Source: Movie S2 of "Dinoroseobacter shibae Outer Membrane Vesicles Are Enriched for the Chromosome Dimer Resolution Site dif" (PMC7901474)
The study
The authors examine the outer membrane vesicles (OMVs) that this Gram-negative dinoflagellate symbiont sheds during undisturbed growth, using light and electron microscopy, DNA sequencing, proteomics and fatty acid analysis, to learn how the vesicles form and what they carry.

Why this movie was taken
It is one of two time-lapse examples used to look at vesicle formation on single living cells. Cells of the strain DSM 16493T, from an exponentially growing culture, were immobilised on a 1% agarose pad of defined saltwater medium with 20 mM succinate and kept at 30°C. Imaging is phase contrast with a 100× oil objective; there is no fluorescent marker, so grey levels report only optical density differences. Cell size and shape naturally vary in this species. Single panel, with the clock in hours at upper right (1 h to 24 h). Images were taken every 5 min for 24 h; the file may repeat some frames. Scale bar 2 µm.

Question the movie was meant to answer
Do individual cells form vesicles while growing on the pad, and if so, where on the cell, when, and what happens to the vesicles and the cell afterwards?

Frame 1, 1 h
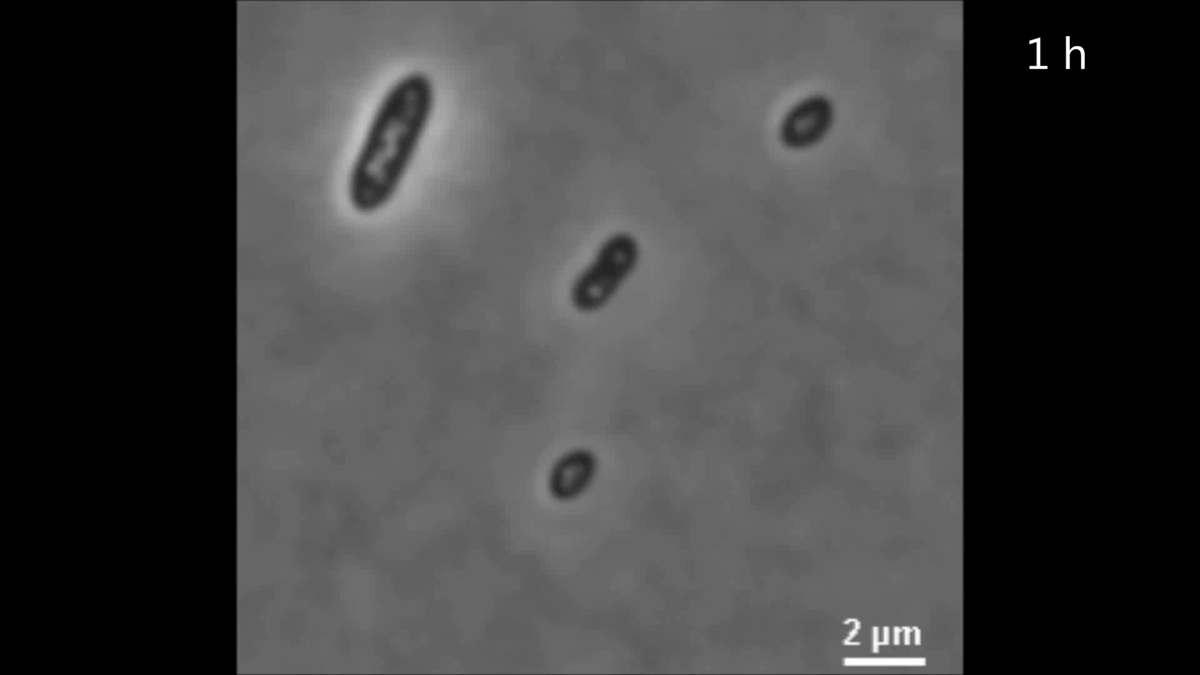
Four *Dinoroseobacter shibae* cells are settled on succinate-fed agarose, apparently intact and at different stages or modes of growth. Two are short ovoids about 1.3 µm long. One, about 2 µm long, is pinched at mid-cell and so is probably dividing, and one is an unconstricted rod about 3.5 µm long. That rod has probably elongated without dividing, in keeping with the species' natural variation in form.

Each cell is bounded by an inner membrane, a thin peptidoglycan wall and an outer membrane, none resolved separately here. To divide, Gram-negative bacteria must draw all three layers inward together. In other species FtsZ organises septal wall synthesis, and the Tol-Pal complex pulls the outer membrane in behind it. Where the outer membrane outgrows or loosens from the wall, it can bulge and pinch off as a vesicle carrying periplasmic contents; vesicles can also form from fragments of lysed cells.

The movie asks whether, where and when living cells do this. No vesicle is visible on any outline yet, though typical OMVs are too small to resolve, so only large ones would show. The pale interior patches could be DNA-rich regions or storage granules, but phase contrast can also brighten cell centres. Growth itself cannot be judged from one frame.

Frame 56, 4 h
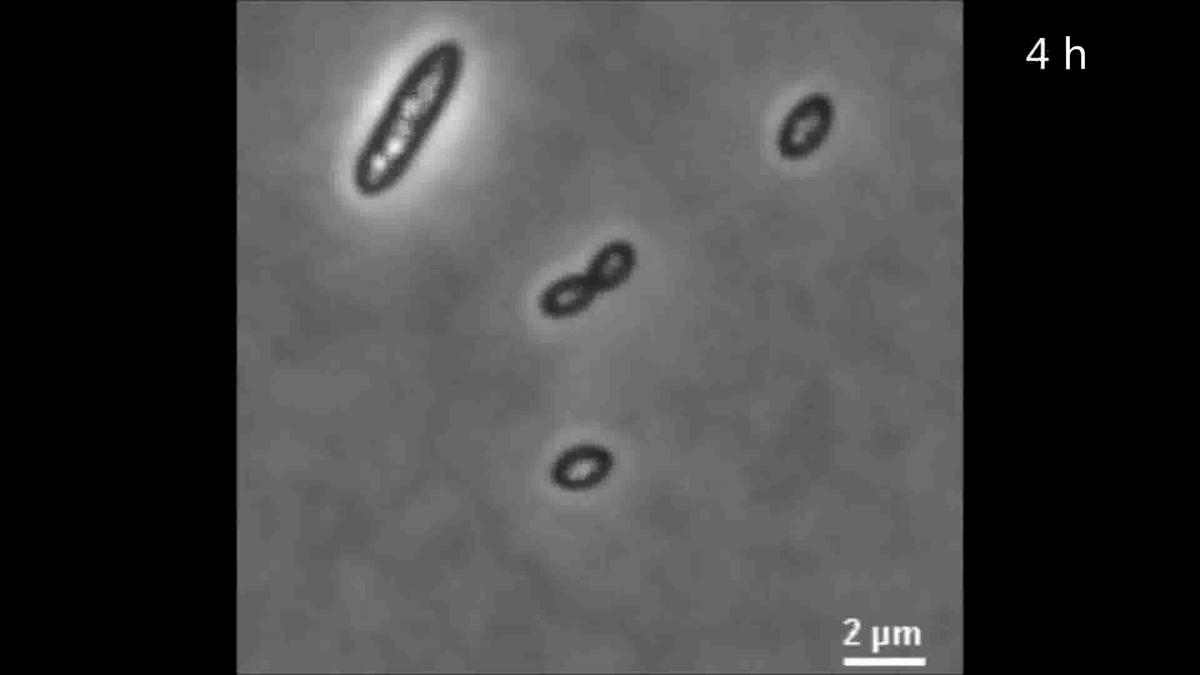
All four cells are alive and growing, converting succinate into new envelope and cytoplasm. Each has lengthened by roughly a fifth to a quarter in three hours, a slow pace that may reflect adjustment to the pad.

The pinched cell confirms it was dividing: its waist deepens, most obviously after 2 h, until two ovoid daughters meet at a narrow junction and tilt out of line. That bend suggests the septum is nearly or fully closed, with the daughters pivoting on a remaining link or simple contact; phase contrast cannot tell whether their outer membranes have separated.

The large rod, now about 4.4 µm, keeps elongating without a visible constriction, so its growth and division are probably uncoupled. Its interior has developed brighter spots that shift position, perhaps storage polymer such as polyhydroxybutyrate or rearranging nucleoids, although phase optics may exaggerate them in this larger cell.

No resolvable vesicle has formed, even at the deepening division site.

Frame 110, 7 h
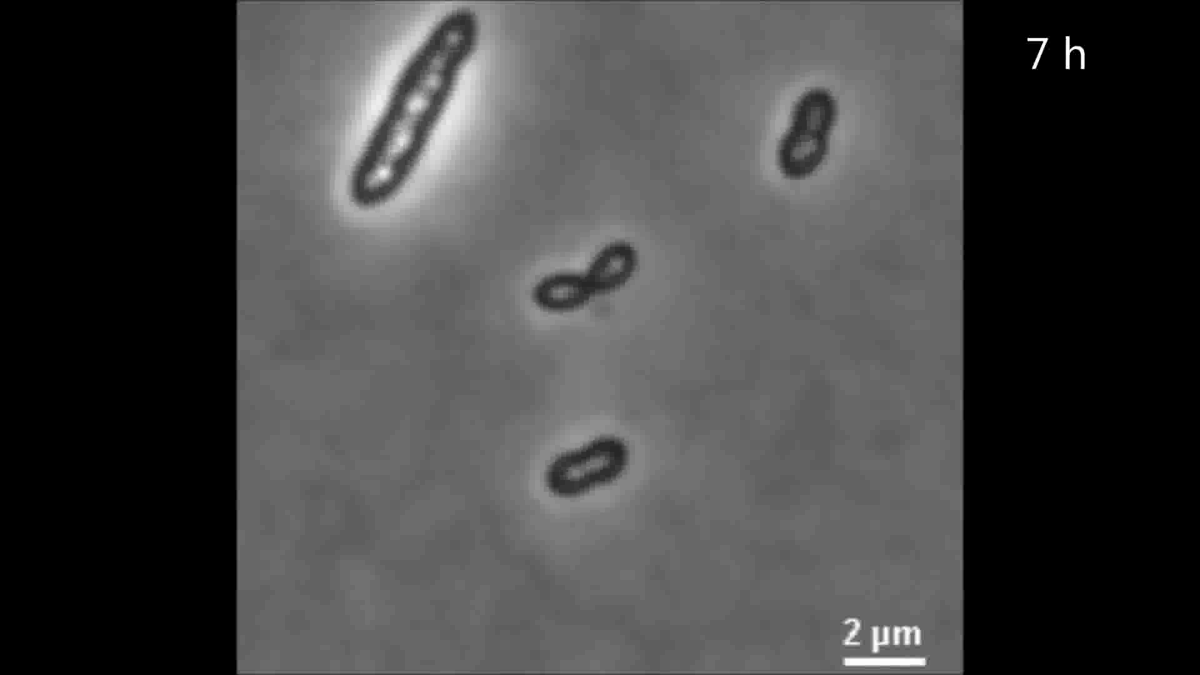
The dividing pair has probably extruded outer membrane at its division site. A faint body about 0.5 µm wide appears at the edge of the junction during the fifth hour on the clock, gains contrast over roughly half an hour while its centre moves slightly outward, and then stays there through 7 h. Its low optical density suits a vesicle filled with periplasmic fluid rather than cytoplasm, and both daughters remain dense and intact, arguing against lysis. Perhaps outer membrane not yet tethered to new septal wall bulged out there. Gradual emergence at the junction favours budding over a particle that drifted in, although no membrane neck is resolved and a trapped particle is not excluded. The daughters stay in contact at a sharper angle, but barely lengthen.

The two other short cells reach about 2.1–2.3 µm and begin constricting near mid-cell from about 6 h, so their elongation has now led into division. The rod grows fastest in absolute length, to over 5 µm. By 7 h it narrows slightly near one end, possibly an early, off-centre division site, which would qualify the earlier suggestion that its growth and division are uncoupled.

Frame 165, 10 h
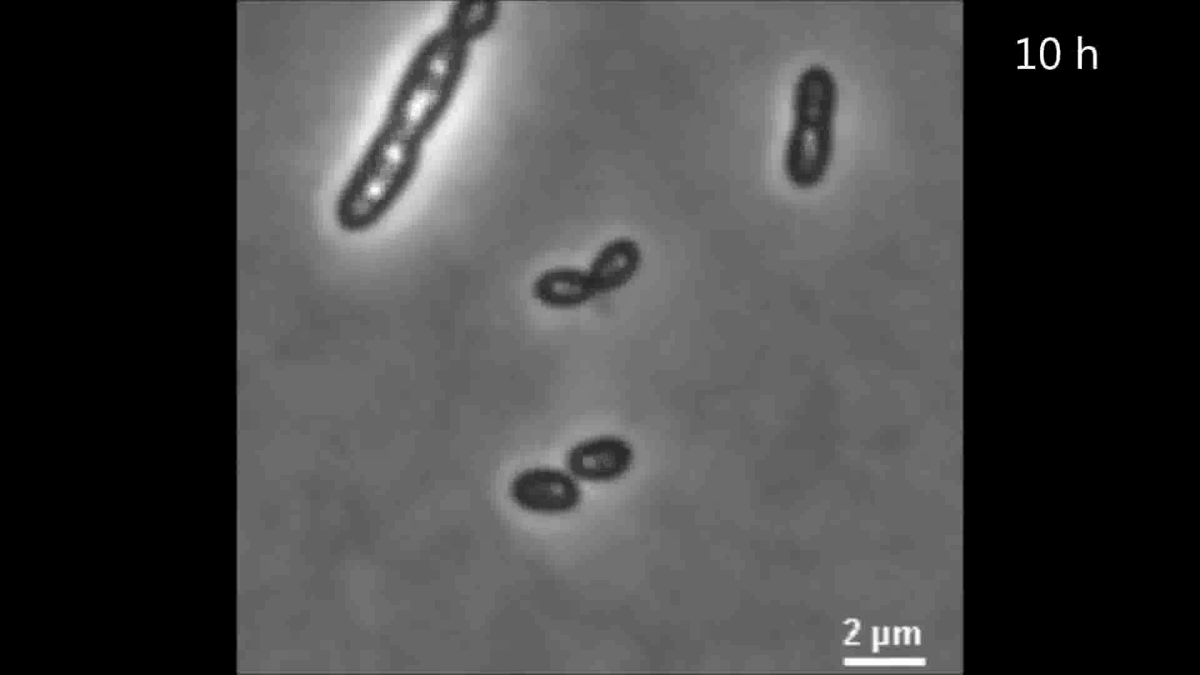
Three of the four lineages are turning growth into division, while the pair with the adjacent faint body has almost stopped growing. The lower short cell completes a near-symmetric division: its waist closes by about 8 h, then the daughters slide into an offset position and each elongates to roughly 1.7 µm. No resolvable vesicle appears at that septum, so division there did not require a large visible bleb; smaller OMVs would be missed.

The rod pinches off a small cell at its narrowed end and by 9–10 h constricts again along the remaining body. Its division is therefore delayed and asymmetric rather than absent, correcting the early suggestion of uncoupling; several chromosome copies probably allow multiple sites. The right-hand cell reaches about 3 µm, but its septation stalls: its waist narrows to 0.83 µm with a dark band across it at about 8 h, perhaps a partial septum or a gap between nucleoids, then narrows no further while both halves keep elongating.

The faint body stays beside the stalled pair's junction without clear growth, so its vesicle identity remains unproven. Both daughters keep dense outlines, with no sign of lysis.

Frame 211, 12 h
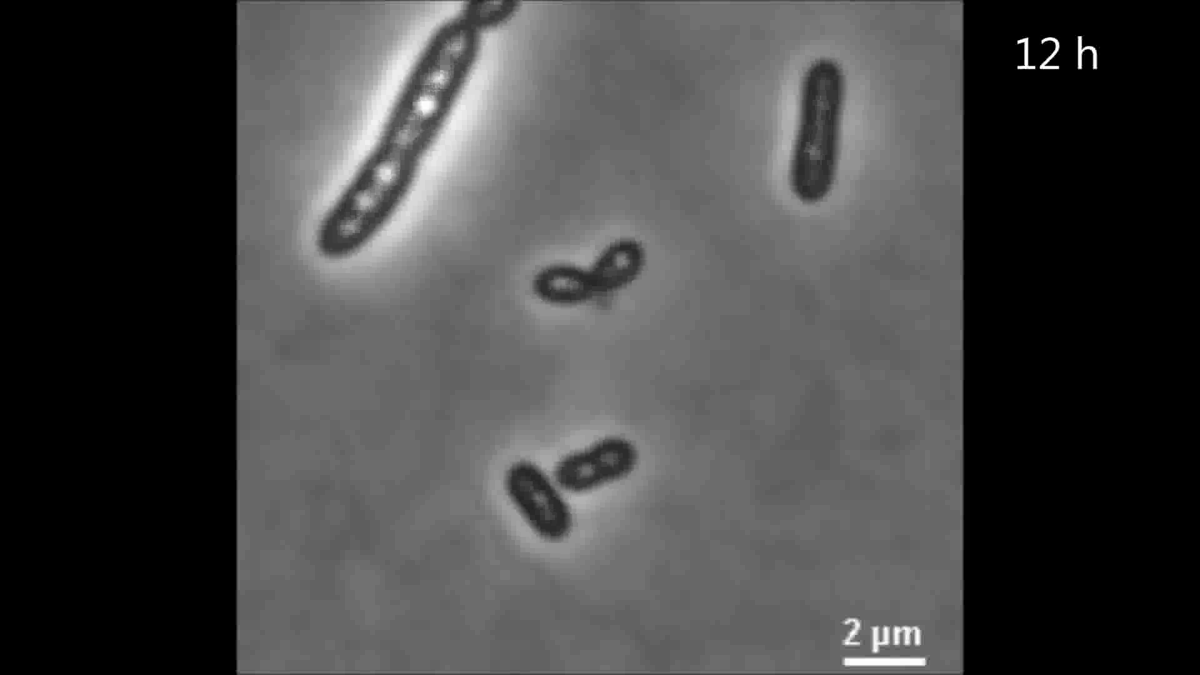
Envelope growth is outpacing septation in the two larger cells. The right-hand cell lengthens from about 3.0 to 3.5 µm while its waist holds near 0.83–0.85 µm. The sides look straighter mainly because the wider half thins, and the dark band across the waist fades by 12 h. The long rod's body grows from roughly 5.5 to 6.7 µm, yet its second constriction becomes shallower. The 10 h reading of these waists as divisions in progress was therefore too confident. The division machinery may have stalled or disassembled, leaving side-wall growth to lengthen both cells, though a slight roll or focus change could contribute. The small end cell tilts away from the rod at a now narrow junction, consistent with a nearly or fully closed septum there.

The lower daughters each reach about 2.1 µm. One pivots steeply, probably pushed by growth against its sister, while the sister develops a mid-cell waist about four hours after their own separation.

The stalled pair hardly lengthens, but the body at its junction changes: it stays about 0.5 µm wide while becoming clearly denser from about 11 h. Material may be accumulating in a small bleb before it can expand, although a shift in focus or overlap with the cells could also darken it. Neither daughter lyses, and no new vesicle is resolved.

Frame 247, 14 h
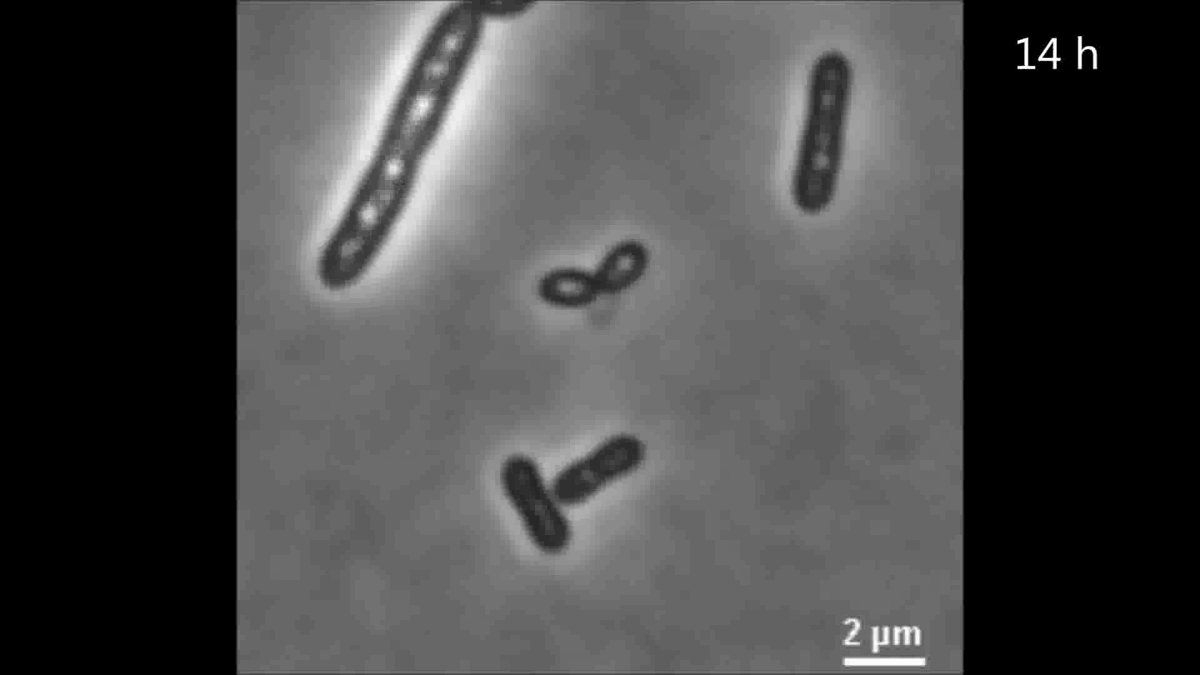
The stalled pair now gives the best evidence yet for vesicle formation by intact cells. The faint body beside its junction extends outward from about 0.4 to 0.7 µm, mainly after the clock reaches 13 h, and becomes a rounded, pale compartment still touching the septal region. Progressive enlargement makes a trapped particle less likely and fits an outer-membrane bleb filling with periplasmic fluid, perhaps where new septal envelope is weakly anchored to the wall. The daughters barely lengthen, so membrane may be going into the bleb while wall growth is halted, but phase contrast cannot trace that supply. Their dense outlines persist, arguing against lysis; release is not seen.

The other cells keep elongating: the right-hand rod reaches about 4 µm, the lower sisters 2.5–2.7 µm, and the long rod's body about 8 µm. Their shallow waists do not clearly deepen, so septation still lags growth, without a resolvable bleb. Rapid elongation alone therefore does not produce large vesicles here.

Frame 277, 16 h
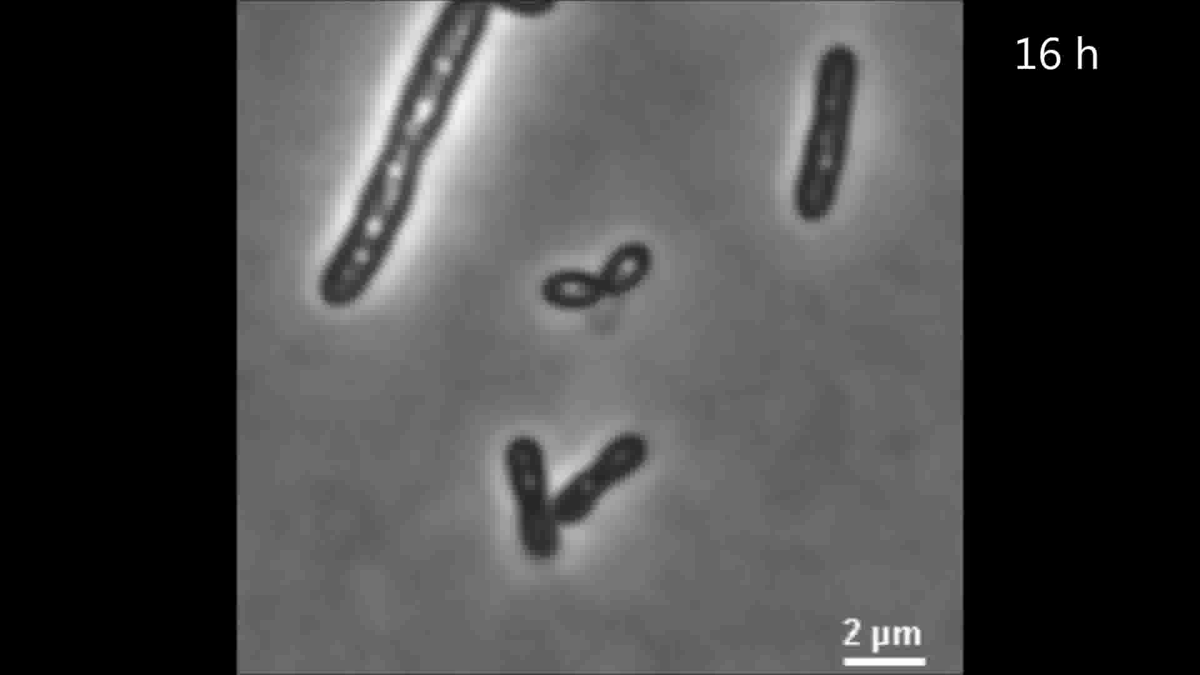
The lower sisters are now turning growth toward division again. Both lengthen to about 3 µm and their mid-cell waists become clearer, especially from the later part of the 15 h mark, as expected if septal wall synthesis is drawing the envelope inward. Neither waist has closed. One sister swings further around their contact point, probably because both are elongating against each other and the agarose.

The right-hand cell reaches about 4.4 µm with only a shallow central waist, so its septation still lags. The long rod keeps elongating past the edge of the field, so its full length can no longer be measured.

The stalled pair keeps its pale bleb beside the septal junction. The bleb rounds up and widens slowly, from about 0.7 to 0.85 µm, with little outward movement, perhaps because membrane supply or osmotic filling is limited. By 16 h a paler zone separates most of it from the daughters, and a narrow darker link remains on one side, as expected if the bleb is drawing out a membrane neck from the septum. It has neither detached nor burst, and both daughters stay dense, which continues to argue against lysis. No resolvable bleb forms at the sisters' constricting sites.

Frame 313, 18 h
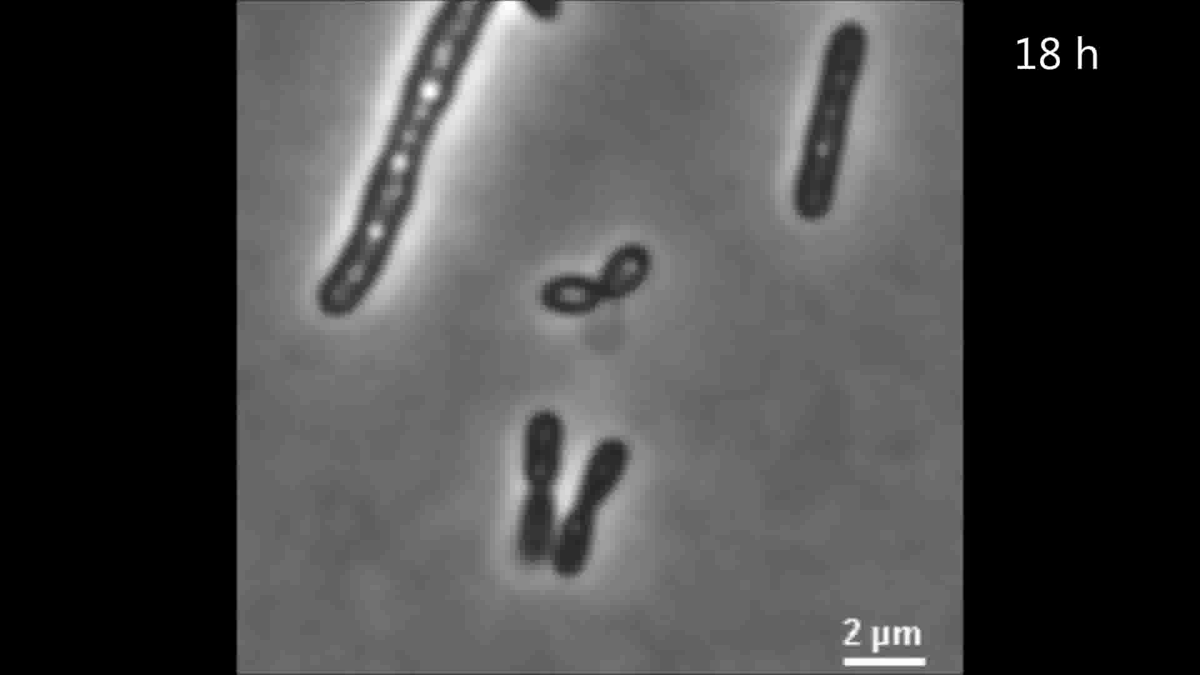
The bleb on the stalled pair is expanding again and now hangs from the septal junction on a resolvable stalk. From about 17 h its outer edge moves away from the junction, and it rounds out from roughly 0.85 to 1.1 µm, so growth has picked up after the slow phase at 16 h. The thin, dark stalk between bleb and junction probably keeps outer membrane and periplasm continuous, so lipid can still flow in while periplasmic solutes draw in water. The bleb does not darken as it widens, which suits water entering along with solutes. The daughters neither lengthen nor lose their dense outlines, so an envelope still being made or remodelled without matching wall growth is a plausible source, though not shown.

The lower sisters now couple elongation to septation: they reach about 3.8 and 3.6 µm, and both waists deepen, most sharply in the longer sister. They swing nearly parallel, and the longer one's end blurs, probably tilted out of focus as they push against each other. Neither constriction bears a resolvable bleb.

The right-hand cell reaches about 5 µm with an almost straight outline, so its division remains delayed.

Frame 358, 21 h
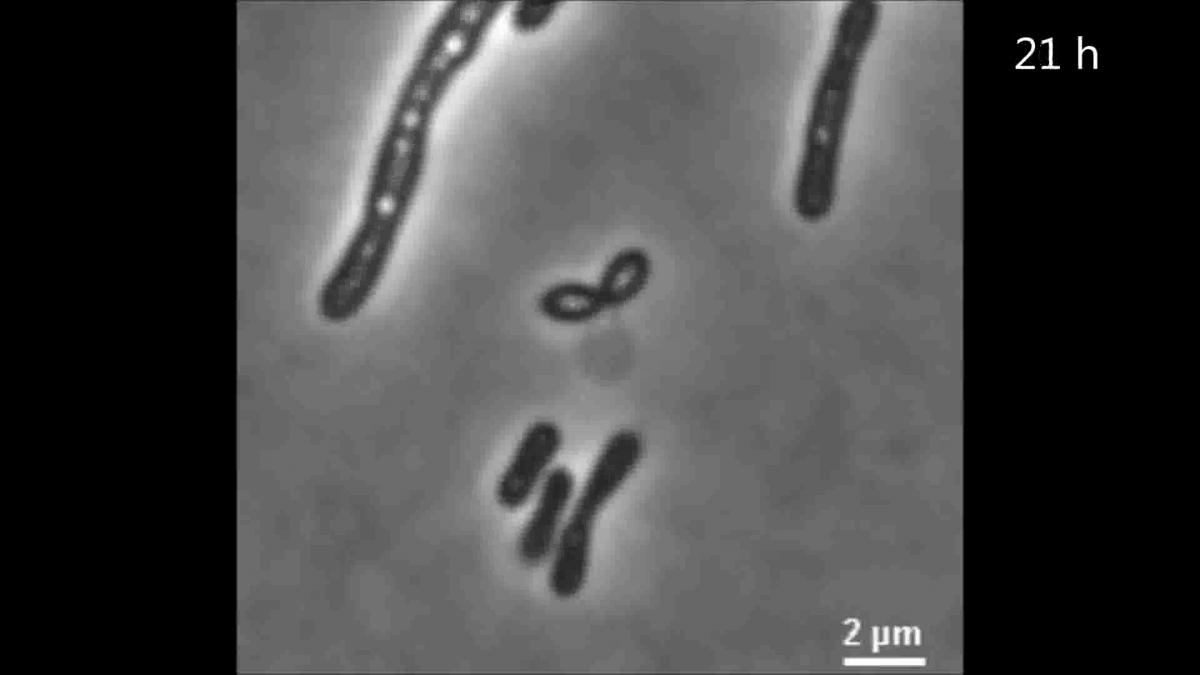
The stalled pair keeps feeding its bleb, which grows from about 1.1 to 1.45 µm, with most of the visible expansion after the later part of 19 h. If it is roughly spherical, its surface has grown by about two thirds. Bilayers stretch only a few percent, so swelling of a taut membrane cannot explain this, and the cells are probably still supplying lipid without building wall. The bleb's centre shifts away from the septal junction and the gap between them lengthens, but the narrow stalk still bridges it at 21 h. The bleb has therefore not visibly been released, and its supply route probably remains open. The daughters keep their length and dark outlines, and neither bursts.

The longer lower sister completes division during 19 h. Its daughters snap out of line, slide side by side and reach about 2.3 µm, with no resolvable bleb at the new poles; one of them is already pinching again by 21 h. The other sister reaches about 4.4 µm, its waist drawn long and narrow but unclosed. The right-hand cell grows beyond the field, still undivided within view.

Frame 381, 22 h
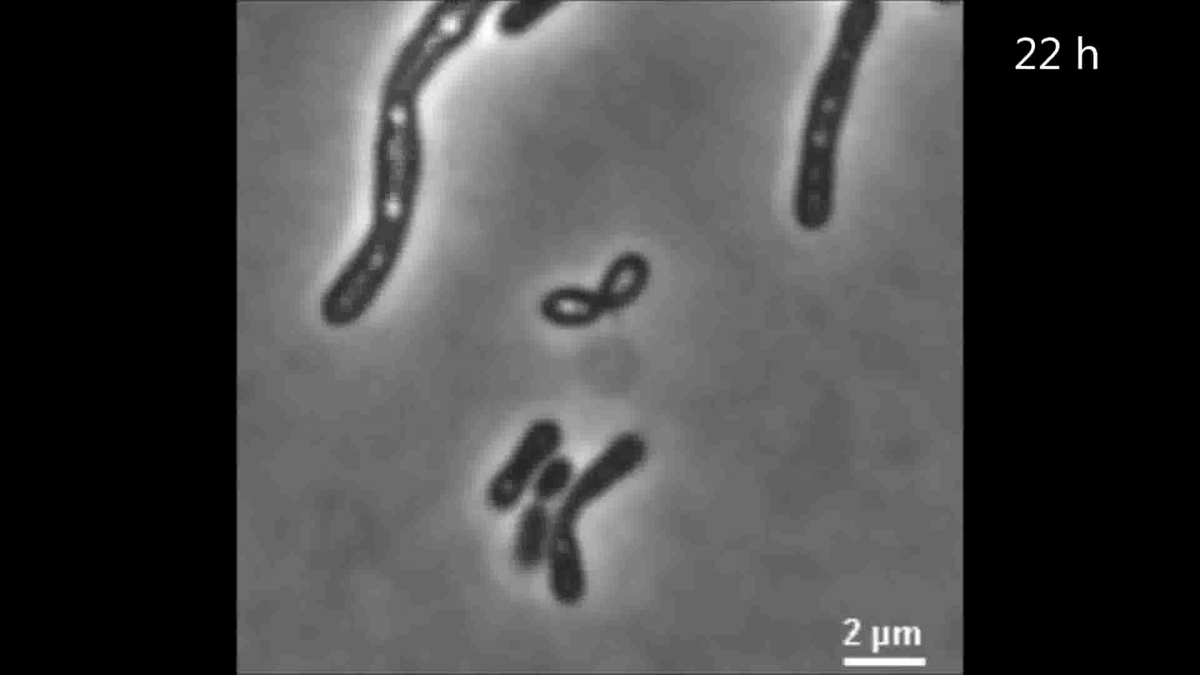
The stalled pair is losing its link to the bleb. The stalk still spans the gap early in the interval, then its middle fades at about 22 h, so the membrane neck has probably thinned below visibility or begun to part. The bleb meanwhile widens from about 1.45 to 1.6 µm and drifts slightly farther from the junction. The daughters' centres become clearly paler, perhaps from storage polymer or thinning cytoplasm, while their edges stay dark and neither bursts.

The two lower lineages push their divisions toward completion. The middle cell, born in the 19 h division, deepens its waist and splits into a short ovoid of about 1.05 µm and a longer, blurred partner late in the interval. This second division comes within about three hours of its birth, so its division sites were probably already being set up in the long parent. Its neighbour folds sharply at its long waist, as expected of a thin, flexible bridge, but its halves still touch and separation is unproven. The new division sites form no resolvable bleb.

The long filament buckles at two slightly narrowed places, probably because it elongates against agarose and neighbouring cells; those places could be stalled division sites.

